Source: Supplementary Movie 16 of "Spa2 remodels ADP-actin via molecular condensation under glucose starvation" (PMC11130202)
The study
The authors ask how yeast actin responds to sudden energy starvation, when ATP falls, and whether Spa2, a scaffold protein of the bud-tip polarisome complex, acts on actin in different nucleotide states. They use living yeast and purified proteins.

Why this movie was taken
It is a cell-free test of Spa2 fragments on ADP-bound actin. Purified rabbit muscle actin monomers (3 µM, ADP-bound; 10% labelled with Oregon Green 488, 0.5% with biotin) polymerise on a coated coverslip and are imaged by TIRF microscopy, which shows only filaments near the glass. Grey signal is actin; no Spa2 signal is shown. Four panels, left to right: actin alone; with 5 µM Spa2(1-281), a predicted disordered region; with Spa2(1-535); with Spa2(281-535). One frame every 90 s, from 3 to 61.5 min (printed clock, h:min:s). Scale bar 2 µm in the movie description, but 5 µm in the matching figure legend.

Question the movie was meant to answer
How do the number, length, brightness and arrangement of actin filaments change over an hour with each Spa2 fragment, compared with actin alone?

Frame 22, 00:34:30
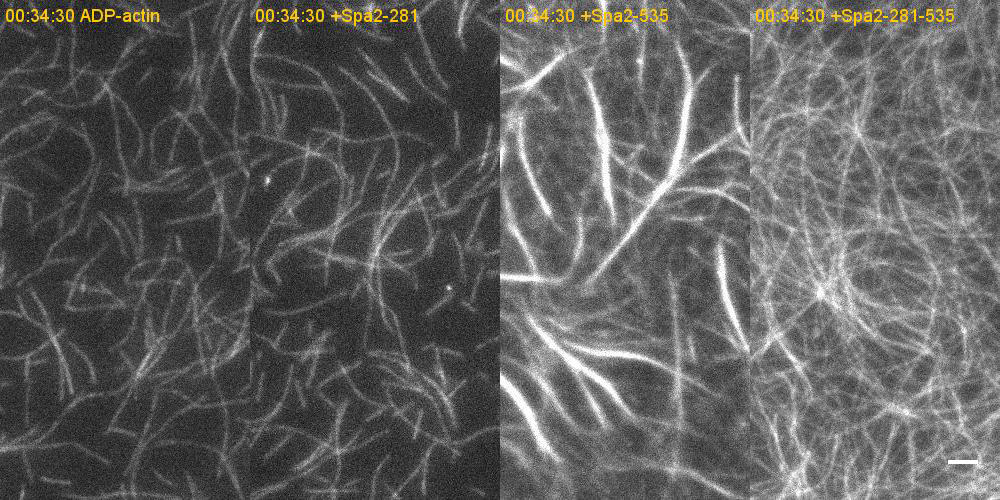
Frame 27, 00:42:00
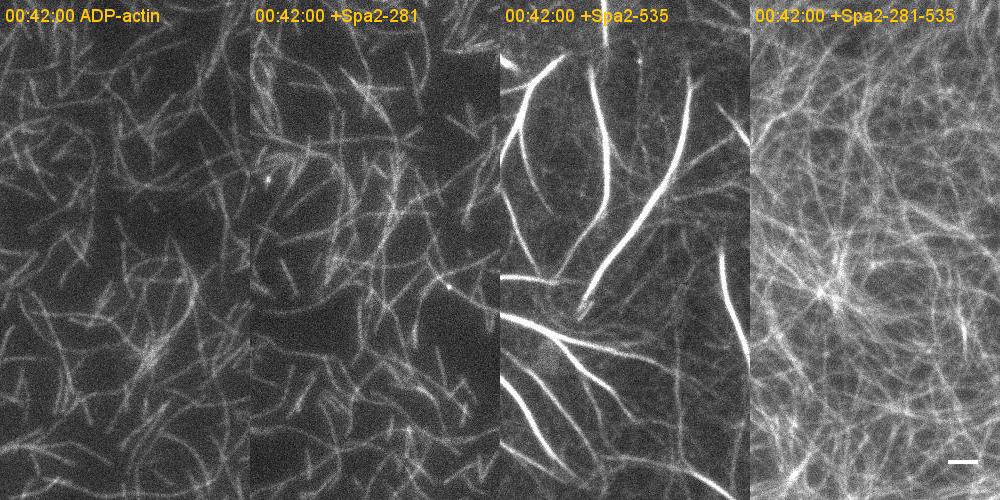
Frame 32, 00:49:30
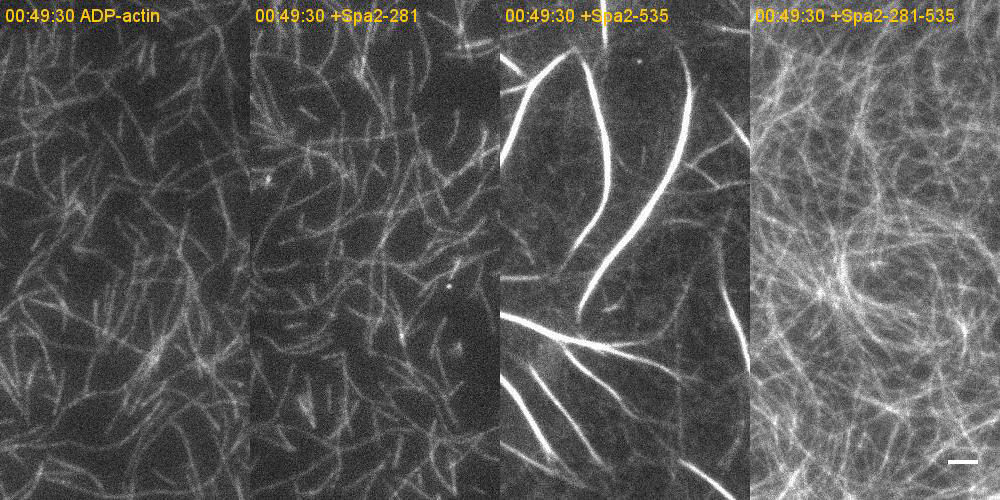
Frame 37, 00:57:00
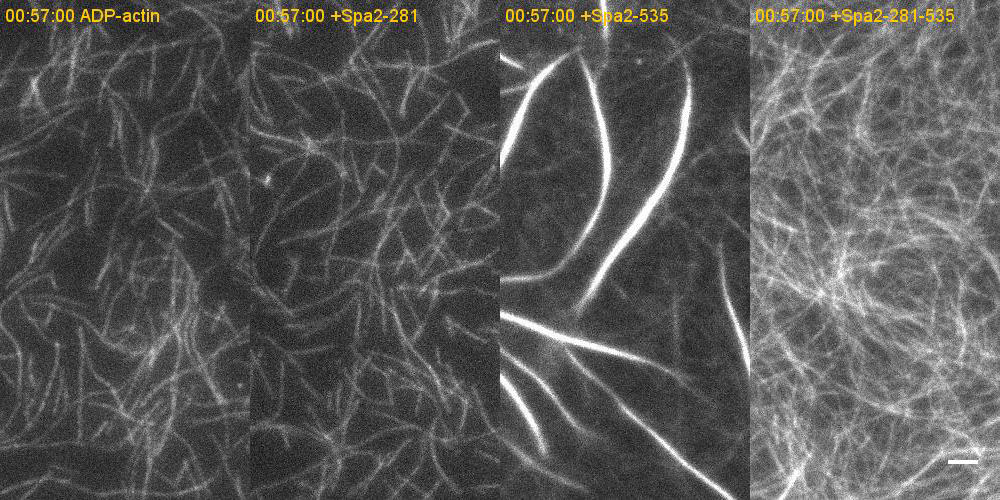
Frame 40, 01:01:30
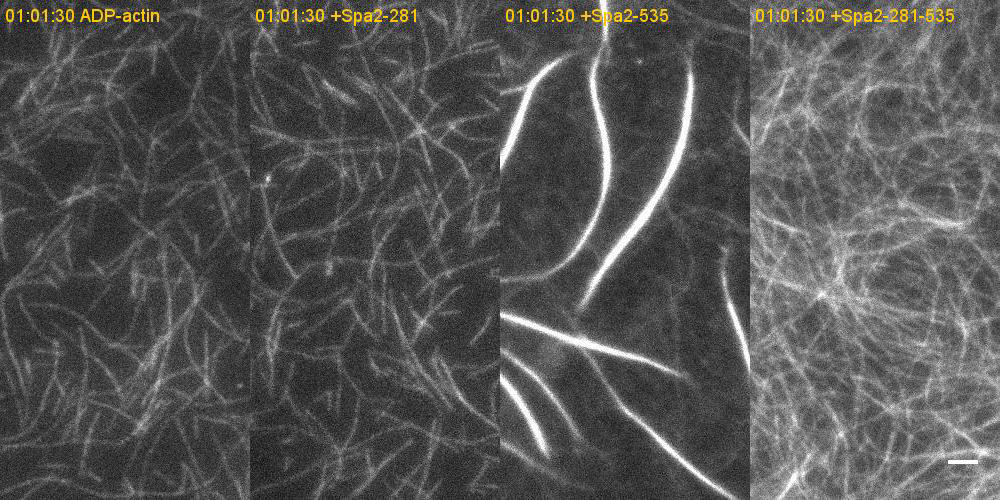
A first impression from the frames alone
One bundle end switches between two thick partners and back. Seen: the transverse bundle's end meets the tip of the central strand at 42 min. At 45 min it appears to curve into the lower end of the diagonal instead, while the central tip stops short. By 48-49.5 min it is short and dim and touches neither. From about 54-55.5 min it is continuous with the central strand as a smooth curve. The notes record loss and repair with the central strand but not the interlude with the diagonal. The upper tip of the central strand also changes partner by 61.5 min, whereas thick shafts keep their course after about 45 min. Inference: few cross-links act at tips, so ends sample partners, while many links acting together hold shafts. This could be how the network edits its connections after bundling has slowed.

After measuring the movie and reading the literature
Frayed actin bundle ends swap contacts, shafts hold
In one test-tube field, two junctions at the thin ends of thick actin bundles made by the yeast protein Spa2 changed apparent contacts between neighbours and back, while the bundle shafts stayed nearly still.

The decisive tests cannot be run on this movie: whether the 45 min contact is adhesion or overlap, whether tips have fewer cross-links, and how often ends swap. What follows is 2 of 2 hand-picked junctions in one field.

Spa2(1-535) gathers ADP-actin filaments into a few thick bundles over an hour. The finding asks what bundle ends do once shafts have settled. I scored each link by the weakest stretch of line between two bundles, relative to empty background; random empty paths in frames 27-40 never exceeded 1.03 (n=1120). The transverse bundle links to the central strand at 42-43.5 min (1.84, 1.39), to the diagonal in one frame at 45 min (2.10, central link down to 0.75), and to the central strand again at 46.5 min (1.68). It then recedes, touches at 51 min, and joins the central strand in one smooth curve in all four frames from 57 min (2.2-3.7). Drift and focus do not explain this. The central strand's upper end goes from the vertical bundle (43.5 min) to the left arch (48-54 min) and back (61.5 min), but with links to both at 54 and 57 min, so it is no clean switch.

The first reading needs softening. A faint tail already ran toward the diagonal at 39-42 min, so a thin strand brightened or docked rather than a thick end swinging over. One frame cannot separate binding from crossing.

Most mid-shaft rows vary by 0.3-0.6 px and two of three ends by 3-4 px, partly because tips shorten. But the third end, the lower central tip, varies by only 1 px, and some shaft rows reach 1.6 px. The contrast is a tendency. Its cause is untested: thin ends are also more flexible, and methylcellulose crowding is present.

No clean swap appears in either other bundle-forming movie. With the trimer lacking the disordered region, weak ends seem to lose and regain contact, on noisy scores. With cofilin, two hairpin links thin and are not regained. ATP- and ADP-Pi-actin form no thick bundles.

The paper reports converging and bundling; Fig. 5b shows this field every 6 min, and nothing on ends was found in text or legends read. The nearest opened paper, PMC4364982, describes zipping and filament sharing at nodes, and transient cross-links are known to let bundles rearrange. I read this as a small, probably real, ordinary case of such rearrangement.

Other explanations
1. Thin tails crossing under or over the diagonal, in and out of the evanescent field, without binding. About 35% for the 45 min contact, about 10% for the joins at 57-61.5 min. For: only near-glass signal, 90 s sampling, loose short filaments in this gap in many frames. Against: at 45 min the strand curves tangentially into the diagonal; late joins persist.

2. Focus or display artefact, about 3%. For: defocus at 40.5 min. Against: frames 27-32 are sharp, drift at most 0.5 px, and the two paths change oppositely in one frame.

3. Crowding by 0.5% methylcellulose rather than Spa2 cross-links holds the ends. Cannot be excluded as contributor (Methods). Against it as sole cause: the other three panels do not coarsen into thick bundles.

4. Filament loss and regrowth instead of swinging, about 20% as contributor. For: thin bundles dim and vanish in Movies 16, 17 and 21; the tail may simply have gained filaments at 45 min. Against: the visible tail extends by about 20 px and shortens by about 10 px in single frames (read).

5. Wetting that depends on the disordered region. Not required for loss and regain of contacts, which also occur with the trimer lacking it; that protein also oligomerises, so condensates are not excluded for Spa2(1-535).

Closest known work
Nearest opened: PMC4364982 (by keyword). Actin bundle networks formed with Mg2+, PEG or filamin in microchambers; small bundles zip together, junctions share filaments, networks come apart when the agent is removed. Same: joining by zipping, shared filaments at nodes. What is left as new: an end changing apparent partner and returning while the bundling protein stays in place, not found in the passages read, and seen here in 1 field.

PMC6432226 (review, by keyword): transient cross-linkers unbind and rebind, so bundles rearrange plastically over about 1000 s. Differs: single bundles bent by tweezers.

PMC8319318 (by keyword): anillin, a passive cross-linker, slides filaments to increase overlap. Differs: directional, no partner swap in passages read.

PMC13308056 (opened, no keyword match): capillary bundling of microtubules by condensates, abstract only.

PMC5478281 (abstract in search only, not opened): reversible zippering of axons, an analogue.

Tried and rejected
A first intensity bottleneck failed where a seed fell outside the mask (for example frames 24 and 37) and was confounded by falling background; replaced by the ridge score with an empty-region null. Transfer of brightness between shafts was not measured because thick shafts saturate. Centroids at rows 55-65 and 290-310 mix motion with the tip leaving the row; a ridge version gave SDs up to 9.5 px that clearly jump to a neighbouring bundle, so only the direction of the contrast is used. In Movie 21 the score was noisy: cross-bundle end 0.37 at 24 min, 1.68 at 28.5, 0.46 at 34.5; thin bundle 1.95 at 27 min, 0.21 at 39, 1.06 at 40.5. No separate null was made for that movie. Movie 17 was read by eye only.

